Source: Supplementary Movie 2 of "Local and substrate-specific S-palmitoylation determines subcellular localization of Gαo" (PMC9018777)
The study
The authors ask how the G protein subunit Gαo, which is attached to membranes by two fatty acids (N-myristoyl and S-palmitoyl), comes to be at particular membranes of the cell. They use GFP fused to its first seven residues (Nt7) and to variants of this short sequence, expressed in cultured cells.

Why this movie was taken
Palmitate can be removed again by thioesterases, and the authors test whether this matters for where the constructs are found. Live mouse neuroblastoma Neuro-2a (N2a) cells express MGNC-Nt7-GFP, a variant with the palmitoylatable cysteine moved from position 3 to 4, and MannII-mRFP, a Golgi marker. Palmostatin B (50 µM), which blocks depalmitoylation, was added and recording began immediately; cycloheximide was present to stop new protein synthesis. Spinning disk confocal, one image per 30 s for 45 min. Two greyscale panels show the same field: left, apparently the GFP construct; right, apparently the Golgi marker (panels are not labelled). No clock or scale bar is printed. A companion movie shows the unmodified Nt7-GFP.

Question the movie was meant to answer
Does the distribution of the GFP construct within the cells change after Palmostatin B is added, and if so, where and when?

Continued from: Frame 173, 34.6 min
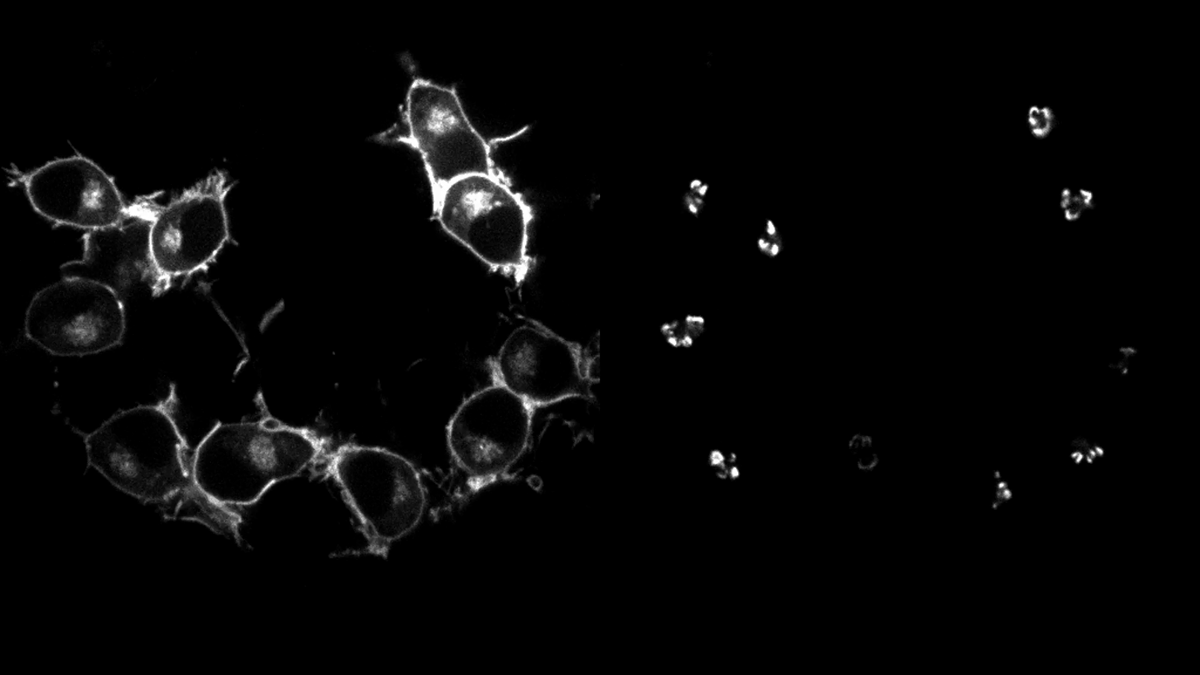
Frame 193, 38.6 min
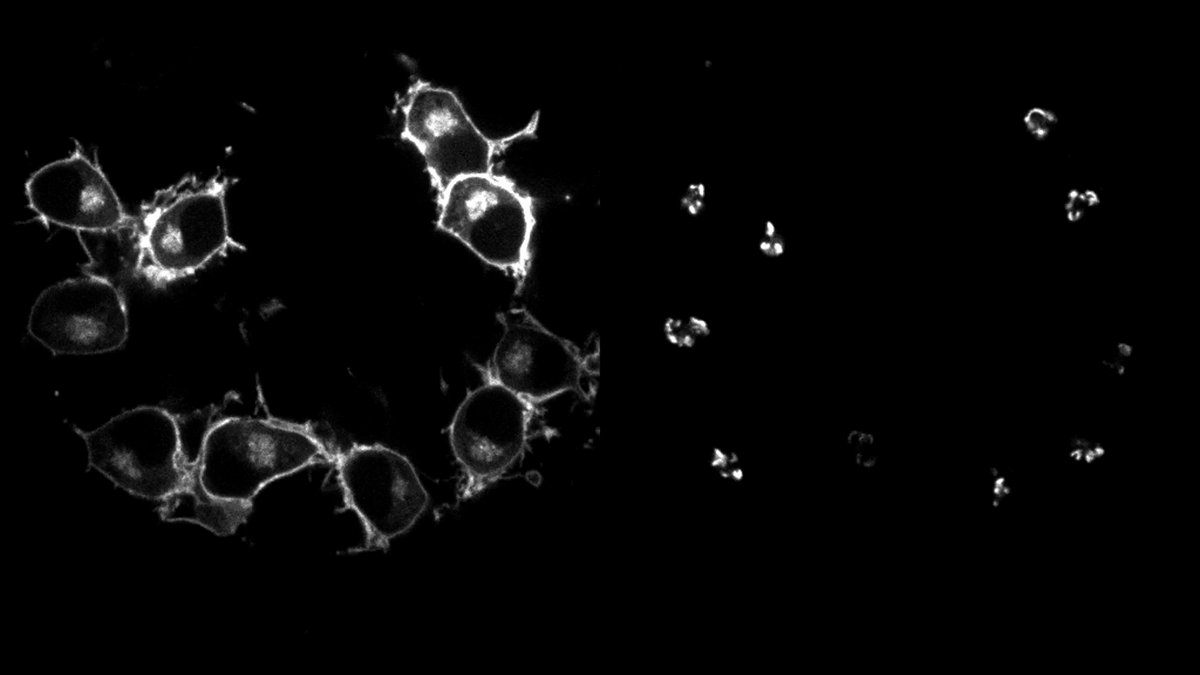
Nearly 39 minutes into Palmostatin B, the Golgi-region pool of MGNC-Nt7-GFP averages about twice its starting brightness, after a gradual climb with no sudden step. In the lower cell of the upper pair the patch is bright and compact while its MannII-mRFP elements stay spaced around an open arc, so Golgi compaction alone does not easily explain its strength. Haze now fills the cytoplasm around the patch in most cells and sharply outlines the dark nuclei. The construct thus appears to be spreading over internal membranes as well as the Golgi, with little of it free. The plasma membrane has dimmed in the upper right-hand cell, but not in all cells.

The right-hand cell of the upper-left pair changes most at its surface. Its thick bridge to its neighbour thins and breaks up by about 36 minutes, the dim flap below fades, and folds then crowd its facing and lower margins. The cell has probably pulled back its protrusions and ruffled the membrane, so this brightness need not mean recruitment.

The middle lower cell's loop flattens against its surface as the spike lengthens, supporting a fold. Below it, a thin sheet spreads while the gap to its left neighbour widens.

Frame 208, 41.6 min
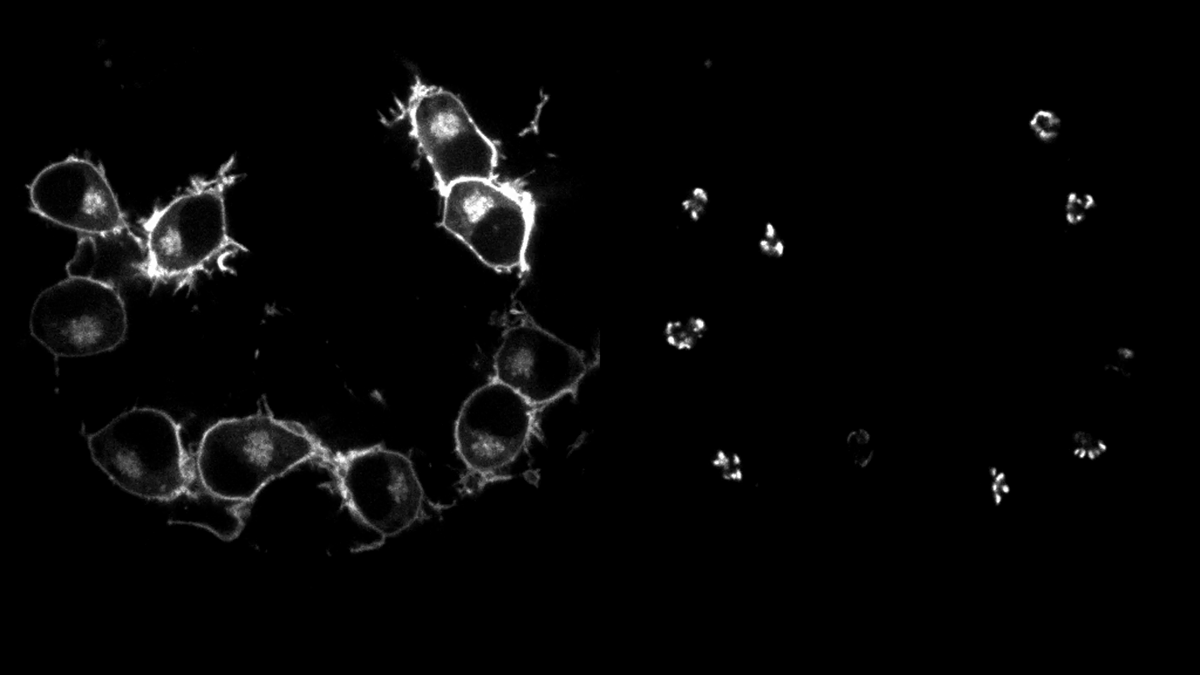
The N2a cells hold MGNC-Nt7-GFP at both the plasma membrane and a strengthened Golgi region almost 42 minutes into Palmostatin B. The pool averages about twice its starting brightness, and little is added in these three minutes beyond a small gain in the right-hand and middle lower cells. In the lower cell of the upper pair, the MannII-mRFP arc draws slightly closer together while the patch keeps its strength, so the two do not simply rise and fall together. Haze persists in the cytoplasm and nuclei stay dark, giving no sign of a large free pool. Continued retention on internal membranes, fed by traffic of existing construct, remains the best reading.

The surface mainly retracts and reshapes. The middle lower cell's spike shortens by about 40 minutes, and the sheet beneath it narrows to a curved strand. The upper pair's side protrusion loses its visible connection, probably by leaving focus. The right-hand cell of the upper-left pair resolves its crowded folds into separate spikes and a curl, supporting folding rather than recruitment as the cause of its bright margin.

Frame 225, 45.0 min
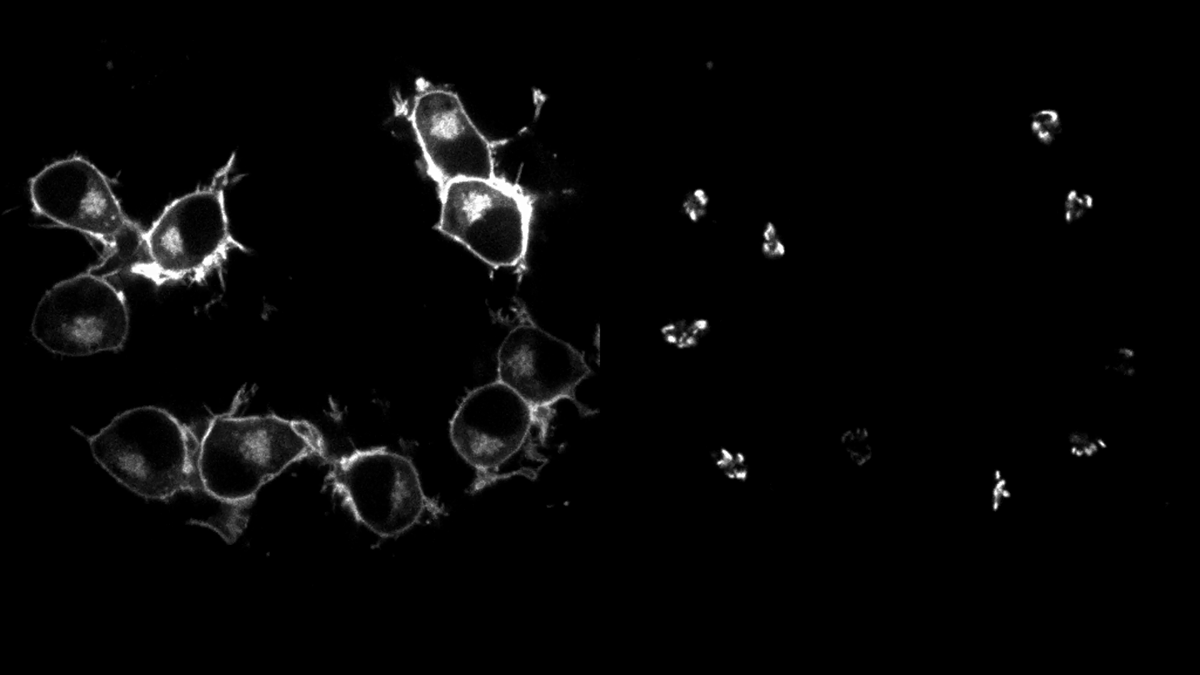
The N2a cells end the recording with MGNC-Nt7-GFP still bright at the plasma membrane but with much more of it inside. The Golgi-region signal has risen to roughly 1.6 to 2.9 times its starting level in every cell, while the MannII-mRFP elements beneath show no matching general rise. Haze has spread through the cytoplasm, and nuclei remain dark, so Palmostatin B has not visibly freed the construct. The shift differs in size between cells but shares a direction: toward the Golgi and other internal membranes. This argues that depalmitoylation does not feed this pool and may normally keep it small. Late GFP maturation could contribute, and the movie offers no check that the drug worked, nor an untreated comparison.

The surface keeps remodelling. The right-hand cell of the upper-left pair gathers its lower folds into a thick, bright band, probably stacked membrane. A branched protrusion appears above the middle lower cell at about 44 minutes and soon meets its surface, while folds at its right-hand contact part into a loop. The upper pair's side protrusion regains its visible connection, supporting the view that it had only left focus.

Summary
Gαo's first residues anchor GFP to membranes through myristate plus palmitate. From other work, thioesterases are proposed to remove palmitate from protein mislocalised on internal membranes so that it can be palmitoylated again at the Golgi, and Palmostatin B blocks APT1, APT2 and ABHD17 enzymes (PMC4755737). Here, N2a cells began with MGNC-Nt7-GFP mostly at the plasma membrane, a dimmer pool around the MannII-mRFP Golgi and a dark cytosol. Over 45 minutes in Palmostatin B the Golgi-region pool grew steadily in all ten measured cells, on average about 1.25-fold by 9 minutes, 1.5-fold by 17, 1.7-fold by 26 and twofold by the end (range about 1.6 to 2.9). MannII-mRFP showed no matching general rise, and its elements rearranged without dispersing. From about 17 minutes a haze also spread through the cytoplasm of most cells but not into the nucleus, as expected of fine membranes rather than free protein. The plasma membrane stayed bright, dimming clearly only in some cells, while cell surfaces ruffled, extended and retracted throughout.

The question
Yes, the distribution changes. MGNC-Nt7-GFP shifts gradually toward the Golgi region and, more faintly, other internal membranes; the rise is measurable by about 9 minutes and continues to 45. It does not leave the plasma membrane or become visibly free. This argues against depalmitoylation feeding the Golgi pool. It fits thioesterases normally clearing palmitate-bearing construct from internal membranes, so that blocking them lets it remain there, but the movie does not show where the added signal comes from. In the companion Nt7-GFP movie, the Golgi pool starts bright, rises a little until roughly 10–17 minutes and then falls back to near or below its start in most cells as cytoplasmic haze appears. Both constructs thus spread over internal membranes, but only MGNC-Nt7-GFP keeps gaining at the Golgi, so the steady gain is not common to every GFP construct under these conditions. Late GFP maturation could still contribute, and without a vehicle control or proof of inhibition the gain cannot be firmly assigned to Palmostatin B.

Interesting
1. The internal MGNC-Nt7-GFP patch extends beyond the MannII-mRFP elements, and it brightens without them. The construct may also occupy trans-Golgi or recycling endosomal membranes. I am moderately sure of the mismatch, unsure of its cause. TGN46 and Rab11 co-imaging in z-stacks would test this.

2. The haze outside the nucleus rises severalfold in several cells, including the upper-left pair and the lower right-hand cell. Endoplasmic reticulum or small vesicles could carry it. I am confident it grows and is excluded from the nucleus, unsure which membrane it is. An ER marker, plus photoactivation of surface construct with vehicle controls, would show what it is and whether it comes from the plasma membrane.

3. Cells become rounder and lose long processes, including those of the lower cluster, and their cross-sections shrink by roughly 5 to 25%, while ruffling continues. This may be ordinary motility, or an effect of Palmostatin B on other palmitoylated proteins, cycloheximide or illumination. The shape change is clear, though some processes may have left focus. Testing needs volumetric imaging with each treatment alone and reduced light.

